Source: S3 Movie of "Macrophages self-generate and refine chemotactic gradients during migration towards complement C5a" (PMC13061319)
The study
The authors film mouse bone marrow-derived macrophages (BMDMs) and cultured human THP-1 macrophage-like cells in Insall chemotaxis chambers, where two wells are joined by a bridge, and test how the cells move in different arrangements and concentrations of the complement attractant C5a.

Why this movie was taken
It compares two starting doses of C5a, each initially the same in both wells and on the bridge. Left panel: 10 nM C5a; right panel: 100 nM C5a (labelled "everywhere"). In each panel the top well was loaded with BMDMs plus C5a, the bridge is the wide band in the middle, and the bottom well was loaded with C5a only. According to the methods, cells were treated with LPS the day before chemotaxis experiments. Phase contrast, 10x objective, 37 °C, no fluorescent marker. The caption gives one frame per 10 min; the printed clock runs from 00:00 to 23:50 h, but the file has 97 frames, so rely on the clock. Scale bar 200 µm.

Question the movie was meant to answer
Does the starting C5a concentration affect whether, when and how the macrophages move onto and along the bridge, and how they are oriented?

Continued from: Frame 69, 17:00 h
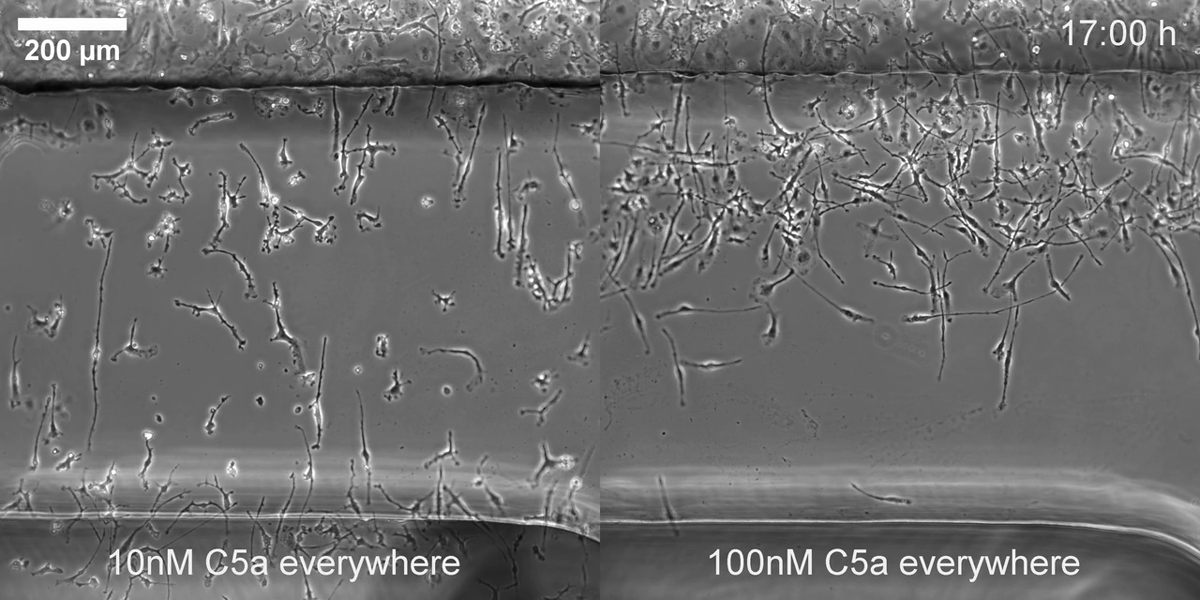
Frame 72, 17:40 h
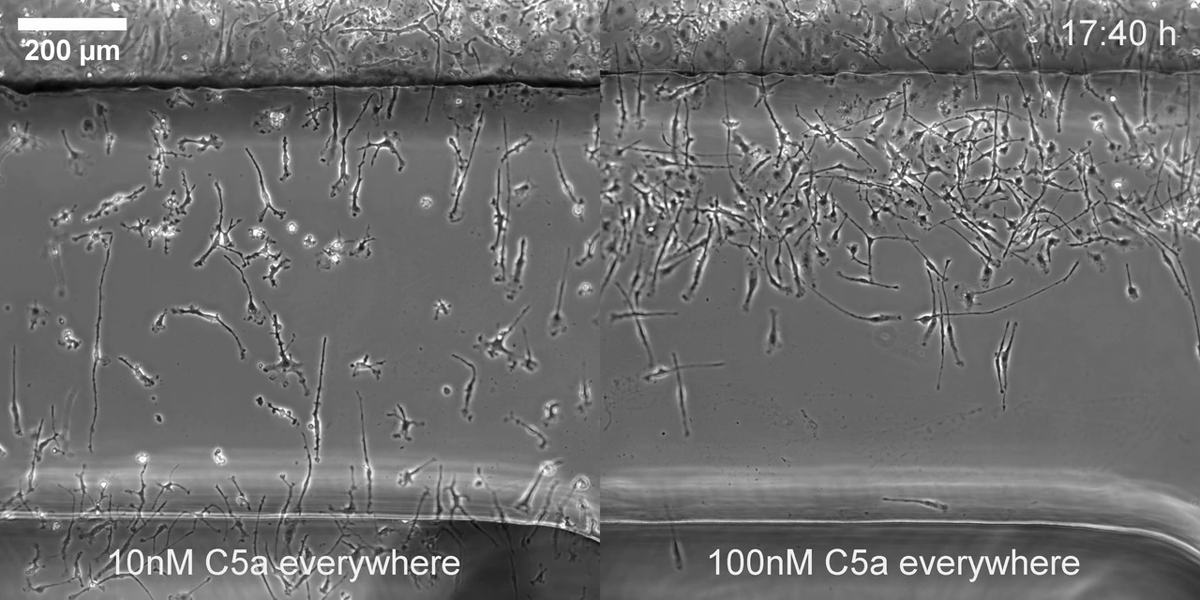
At 10 nM, rear release follows the turn made by the arched macrophage: its front gains about 55 µm outward while the end that had held swings in by a similar distance, so the new polarity now organises the whole cell. The large branched cell moves its body outward, but its front splays into several arms, so polarity that looked settled at 17:00 has reopened. A compact cell separates from beside that front, so I probably overstated how far it had reached. A U-shaped group contracts by 17:10, travels roughly 90 µm, then resolves into a fan-fronted cell and a neighbour. One star-shaped cell remakes its arms without moving, and the very long cell stalls.

At 100 nM, the foremost macrophage enters the far well; its companion still tracks along the rim. One leader gains about 55 µm while another stalls. More short cells at the crowd's edge point outward, perhaps responding to a partial cue, but sideways crawlers still persist.

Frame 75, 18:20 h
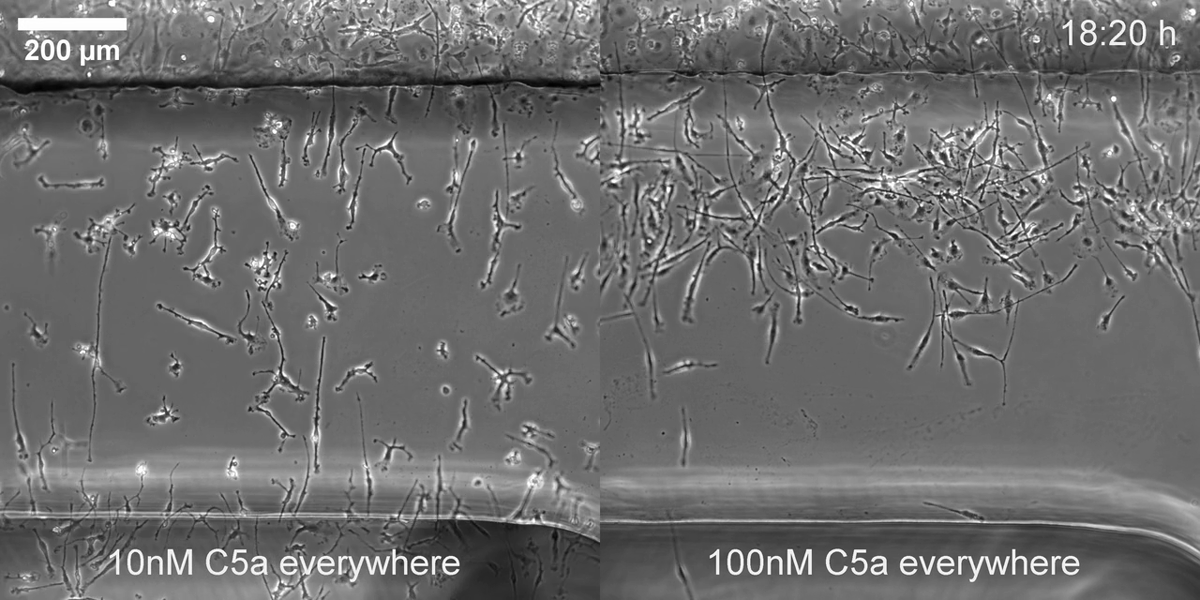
At 10 nM, polarity and displacement again differ from cell to cell. The arched macrophage that had turned outward completes its turn: the end that once held follows in behind, the cell straightens along the outward axis, and its front gains about 55 µm more, so the winning front now moves the whole cell. A second arched macrophage, nearer the well, does the opposite, straightening obliquely and pulling its outward end back about 30 µm by 18:10; that front was probably not consolidated. A fan-fronted macrophage carries its front at least 50 µm outward while its tail follows. A forked neighbour loses a side arm and moves a little under 50 µm. The large branched cell stalls, arms still splayed. A side protrusion on the very long cell grows about 55 µm while its main tip barely advances, suggesting a competing front, although an overlapping cell could look alike.

At 100 nM, one leader separates from the sideways cell it had overlapped and reaches about 730 µm, its rear shortening; another gains about 55 µm. A third stalls, and the rim-tracking macrophage keeps sliding. The crowd advances too, its edge gaining roughly 25 to 55 µm across the bridge. Collective and solitary travel therefore run together, even though many crowd members point sideways.

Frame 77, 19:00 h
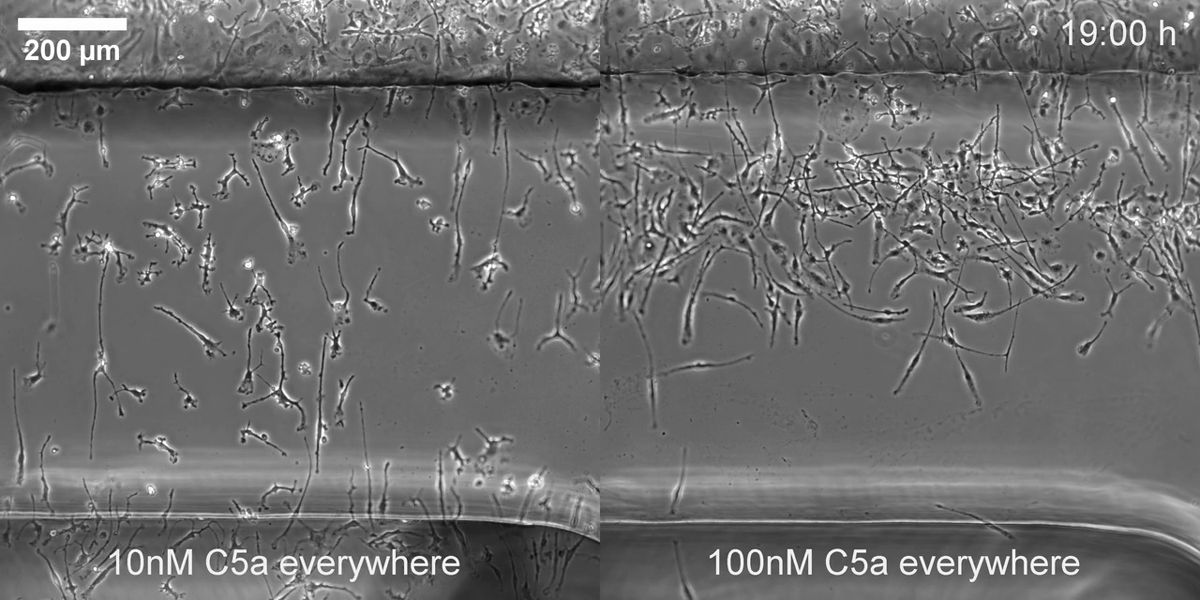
At 10 nM, macrophages resolve competing fronts into outward travel. A large star-shaped cell that came from the earlier U-shaped group loses its arms by 18:40, moves about 115 µm toward the far rim, then forks again, probably because its polarity is renewed repeatedly rather than fixed. An arched cell near mid-bridge straightens and sends one end about 70 µm outward, while the fan-fronted cell advances a similar distance with its tail following. The large branched cell bends one arm outward by about 60 µm but keeps another, so its competition is unfinished. A two-tailed cell also gains about 55 µm, so an unresolved rear need not stop movement. The very long cell's main tip still stalls.

At 100 nM, the rim-tracking macrophage finally crosses into the far well, so the rim delays cells without excluding them. The leader behind reaches about 810 µm, at roughly 2 µm/min. Two others gain about 45–50 µm, but a third pulls its outward tip back and a sideways cell elongates across the bridge. The crowd's outermost edge gains little, yet its dense part moves about 25 µm outward as cells press in from behind.

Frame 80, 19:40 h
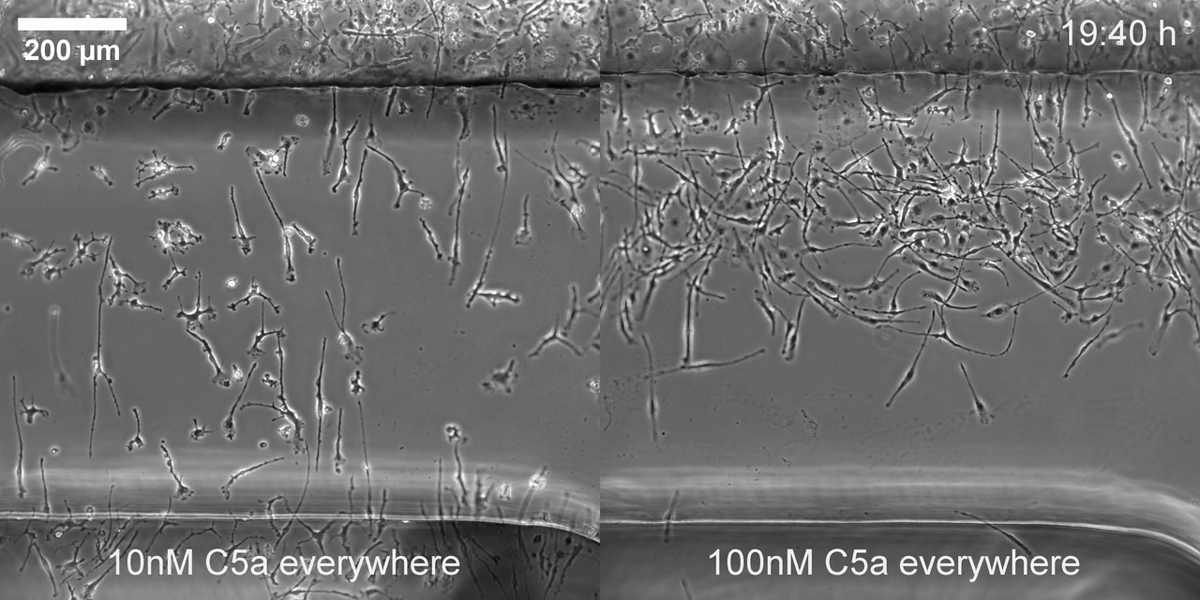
At 10 nM, macrophages keep turning several fronts into one. A Y-shaped cell loses its fork by 19:20 and carries its single front about 100 µm outward, its former arm becoming the tail. Polarity also reopens: a cell spreads a broad fan at 19:20, then splays sideways arms, still netting about 60 µm. Another moves about 80 µm with its rear close behind, whereas the large branched cell extends about 40 µm with its rear fixed. The very long cell still stalls, and neighbours separating from its rear expose a bare, immobile tail, probably held by adhesions. Near the far rim, a sideways cell turns outward.

At 100 nM, the next leader pauses at the rim until 19:10, then crosses it, averaging about 1.4 µm/min, so the rim again slows a cell. Behind it, one leader gains only about 35 µm while its long rear retracts, leaving it compact. The crowd's flanks advance by about 40 µm, but its centre holds and many members there remain arched sideways. Shallow depletion or crowding could explain that, but neither can be distinguished without seeing C5a.

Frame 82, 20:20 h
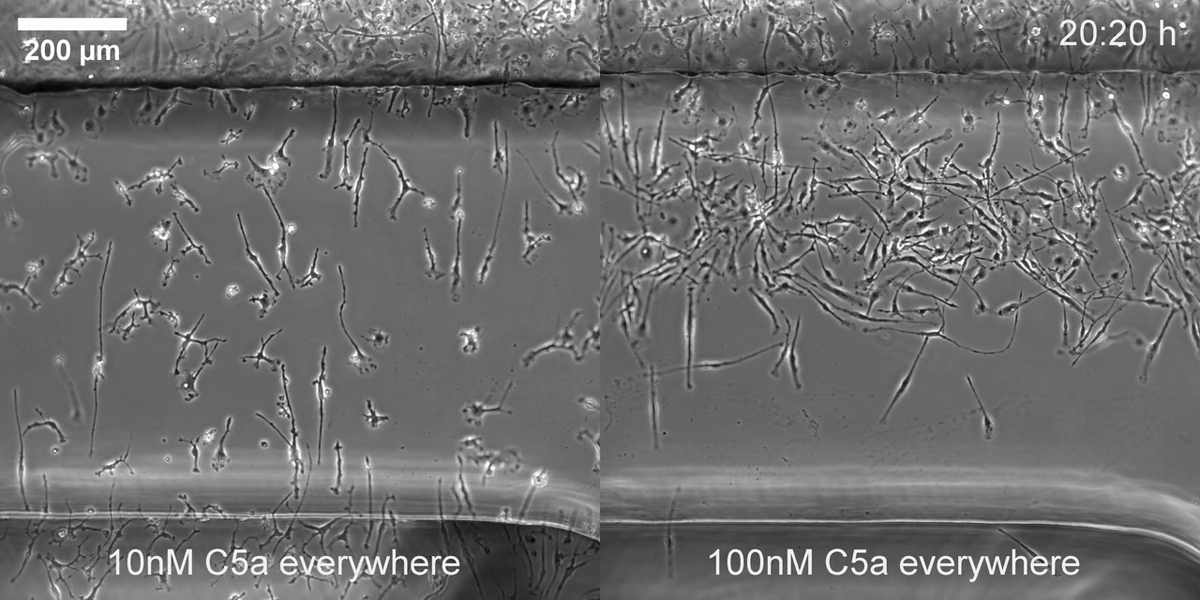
At 10 nM, macrophages resolve both ends of the cell axis. A two-tailed cell draws its short tail into the longer one and carries its body about 45 µm outward, while the surviving tail end barely moves; release of that side's adhesions would explain this. Another loses its front side arms by 20:00 and advances about 80 µm, with its rear following by about 50 µm. A sideways cell parts from a long neighbour's tip, slides broadside outward, then gathers into a compact cell, netting about 85 µm; the exposed tip pulls back about 35 µm. Movement thus need not await a clean front-rear axis. The very long cell still stalls.

At 100 nM, the leader at the rim stretches about 65 µm farther into the far well, mostly by 20:00, while its rear holds on the bridge, so its slowing was temporary. Others gain about 25–55 µm, but one sideways cell elongates across the bridge. The crowd's flanks extend by roughly 25 to 35 µm, while its arched centre stays put, those members still lacking effective outward guidance.

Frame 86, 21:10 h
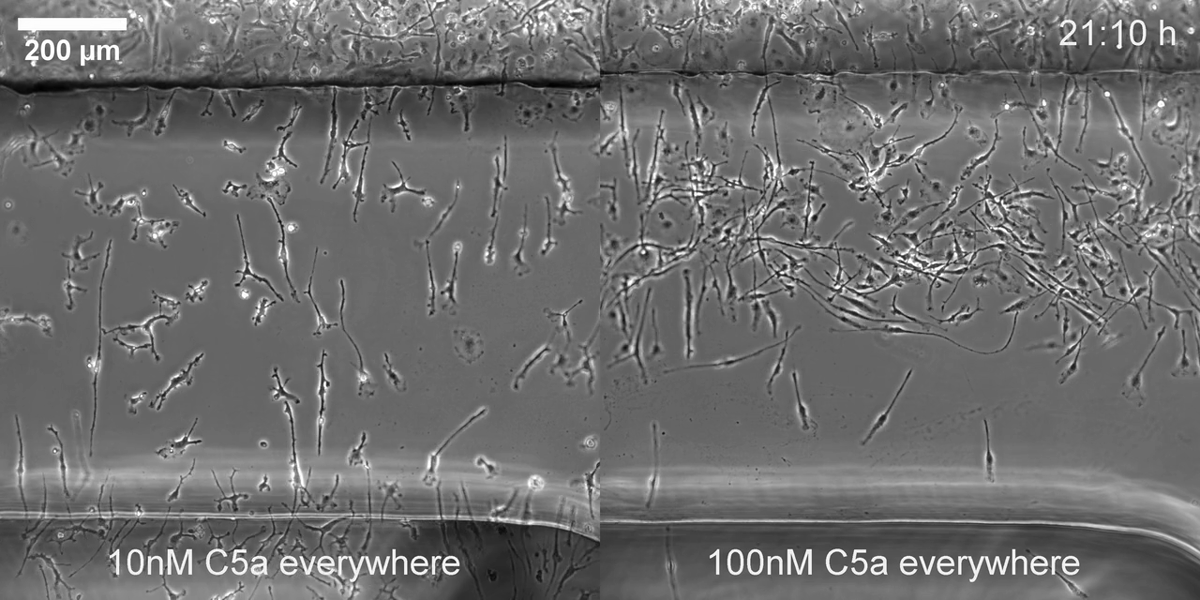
At 10 nM, polarity resolution again turns into travel. The fan-fronted macrophage near mid-bridge crawls about 100 µm outward, its tail drawn into a thin tether by 20:40 and gone by 21:00, probably once its rear attachment gave way. Its cross-shaped neighbour loses its side arms, forms one oblique axis and carries its front about 60 µm outward. Near the far rim, an arched macrophage straightens: its leading end gains about 100 µm while the other swings in behind, so here the whole cell follows the winning front. The very long cell stalls.

At 100 nM, the macrophage in the far well has released its rear from the bridge. Behind it, two isolated leaders gain about 80 and 110 µm, reaching roughly 750 and 800 µm. Another parts from a sideways cell and advances about 80 µm, while that neighbour stays sideways. A few cells at one flank extend outward, but the crowd's arched edge hardly moves: escape remains cell by cell, not a renewed collective advance.

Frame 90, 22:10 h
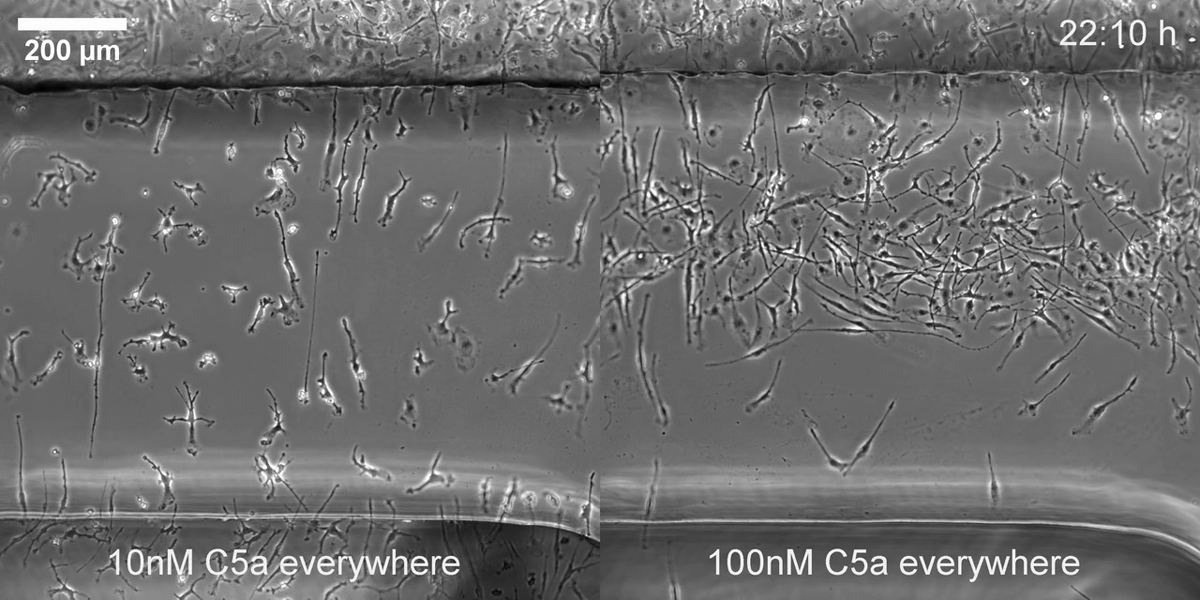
At 10 nM, macrophages show again that outward travel does not require a tidy front-rear axis. A spindle-shaped cell sprouts several arms by 21:40 and becomes a cross, yet moves about 70 µm toward the far rim. Another carries its body outward by about 130 µm, over 2 µm/min, while its tail end stays fixed; the tail thins into a tether roughly 260 µm long, probably because rear adhesions hold while actin keeps driving the front. A forked neighbour does the reverse: its long tail collapses by 22:10 while its front gains little. At the far rim, a long outward-pointing cell shortens and splays into a star, so polarity is lost there. The very long cell still stalls.

At 100 nM, the leader nearest the far side carries its front about 75 µm onward, across the rim, while its rear trails on the bridge. Two other isolated leaders advance about 65 and 100 µm, converging until their fronts touch by 22:00. Whether they attract one another or meet by chance is unclear. A few flank cells push out by roughly 75 µm, but the crowd's arched, sideways edge hardly advances.

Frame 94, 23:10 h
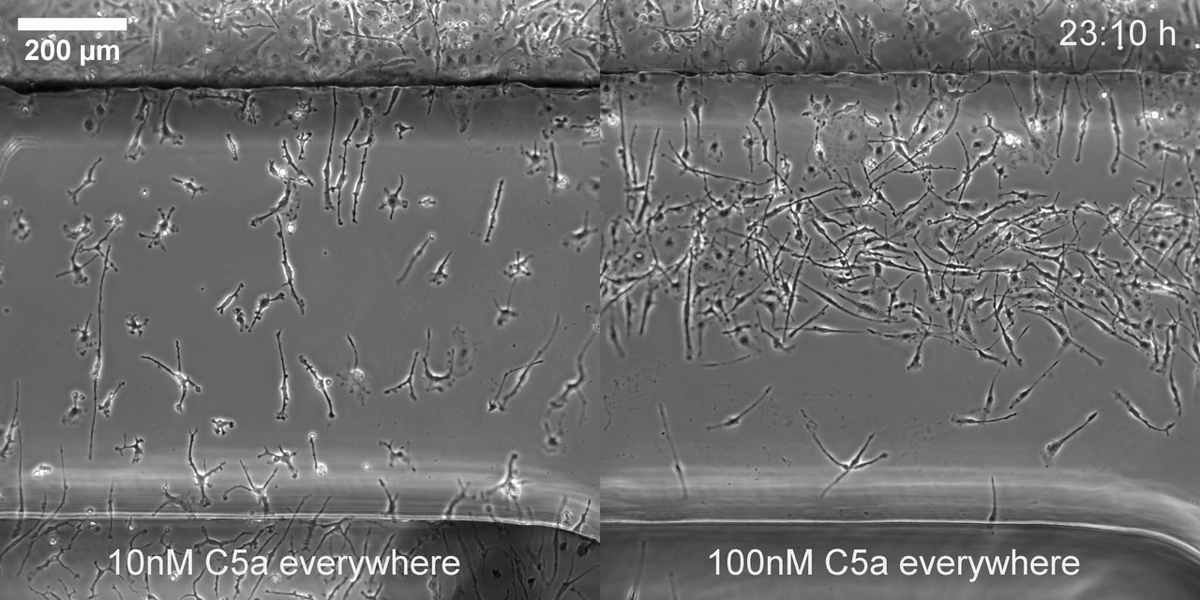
At 10 nM, the tethered macrophage finally couples rear to front. Its body travels about 150 µm by 22:50, close to 5 µm/min at its fastest, while the held tail stretches to nearly 400 µm. Then the tail recoils, mostly within 10 min, leaving a compact cell that slips back slightly. A weak rear adhesion under rising tension would explain this. The cross-shaped macrophage drops its side arms by 22:40 and carries a fan about 80 µm outward with its tail following, then forks. The star at the far rim turns outward again with trailing arms, so its polarity loss was temporary. The very long cell still stalls.

At 100 nM, the leader that had stretched over the rim brings its rear across, so the whole cell is in the far well by 23:10. Another isolated leader gains about 135 µm, over 2 µm/min, to roughly 775 µm. The converging pair overlaps into an X and one front extends beyond, so contact does not make them recoil. A further cell reaches the rim, but two veer sideways and the crowd's edge barely moves.

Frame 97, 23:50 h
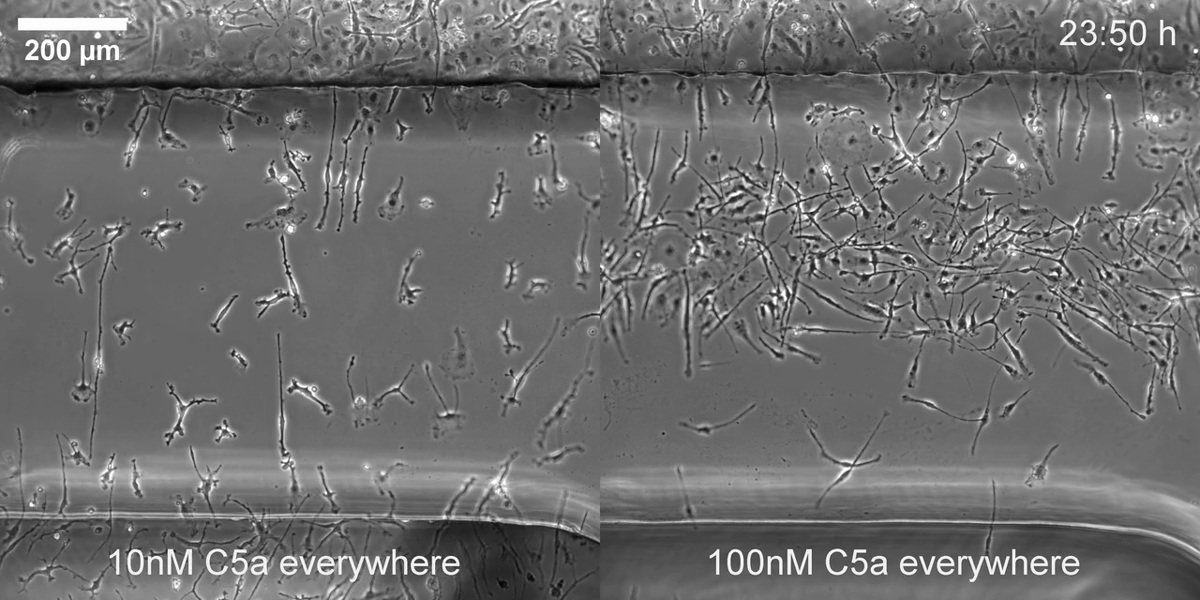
At 10 nM, small macrophages still turn polarity into outward travel. One compact cell moves about 140 µm to the far rim, near 3.5 µm/min, while a fan-fronted neighbour gains about 80 µm with its tail following. Rear release still limits others: one front advances about 70 µm while its tail end stays put, probably held by adhesions. The Y-shaped cell gains about 60 µm by 23:40, then its front splits again. The very long cell still stalls.

At 100 nM, one leader shortens from behind onto the rim, and another reaches about 50 µm farther into the far well. The crossed pair barely moves, and another cell arches sideways. The crowd's edge hardly moves now and lies near 510 µm, having slowed from about 0.6 µm/min before 19:40 to below 0.2 µm/min since. Its cells show no net outward alignment, so the cue within it is weak, or crowding overrides it.

Overall, higher C5a delayed departure and left a dense, poorly aligned band, without preventing outward crawling. Slower depletion fits the delay, but C5a is unseen and loading was unequal.

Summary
LPS-primed macrophages crawl by coupling actin-driven fronts to rear release. C5a began uniform, so any gradient had to arise later, plausibly as crowded cells removed C5a through receptor uptake and left more ahead.

At 10 nM, newcomers crossed the well edge by about 01:00, reached the far rim around 08:00 and entered the far well from about 10:20. Thereafter they kept crossing as scattered cells, most of them outward-pointing, although forks, held tails and stalls persisted.

At 100 nM, the first cell emerged around 02:30 and more followed after 04:50. A dense band then travelled: its half-occupied front went from about 240 µm at 13:20 to 470 µm by 19:40, near 0.6 µm/min, and only to 510 µm by 23:50, while its rear thinned near the well. Isolated leaders crawled at about 2 µm/min; the first entered the far well by 17:40 and at least three more followed by 23:10. High dose thus delayed departure without preventing locomotion. The pattern fits slower depletion, but C5a was never seen.

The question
The movie answers partly. Macrophages enter and cross the bridge at both doses, so 100 nM does not abolish migration. It starts it later and packs it differently: at 13:20, 10 nM cells span the bridge and enter the far well, while 100 nM cells form a band near their own well with a few leaders. Recruitment at 100 nM ends up larger: covered bridge area rises from about 30 to 60%, against a steady 30% or so at 10 nM, from which cells also leave. Orientation differs too. After 21:00, cell edges in the middle of the 100 nM band lie outward about 30% of the time and sideways nearly 40%, close to or worse than chance, against roughly 60–66% and 10–20% at 10 nM.

Causation is less secure. This is one chamber per dose, and the 00:00 frame shows unequal loading. In a C5a-free chamber of the same study, macrophages also spilled out, but sparsely until about 9 h and only over the near half by 18 h, so dispersal alone is slower. In another 10 nM chamber a dense band formed and reached the far side, so a band is not peculiar to 100 nM. Known self-generated gradients behave similarly: saturation delays the wave, and the leading group is denser at high dose (PMC4794234, PMC7066204).

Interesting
1. The 100 nM band advances while its rear clears, visible from 13:20 to 23:50. Macrophages may carry a depletion zone with them; local crowding could also hold the band together. Confidence: high for movement, moderate for depletion. Test with labelled C5a, a non-degradable C5aR1 agonist, or C5aR1-null cells mixed in.

2. Rear release often limits travel. At 10 nM, one body advanced while its tail stretched to nearly 400 µm, then recoiled by 23:10. Adhesions probably hold against actomyosin tension; macrophages lacking RhoA and RhoB retract tails poorly yet still chemotax (PMC4848558). Confidence: high for stretch and recoil, moderate for cause. Test with paxillin and myosin reporters, ROCK inhibition and altered adhesion ligand density.

3. Front leaders outrun a poorly aligned crowd at 100 nM, and two converging leaders overlapped without recoiling. In modelled self-generated gradients only the leading cells see a steep gradient, which could explain an undirected interior; crowding could too. Confidence: high for the orientation difference, low for its cause, and the contact is a single case. Test by tracking labelled cells across loading densities and scoring many collisions with and without C5a.

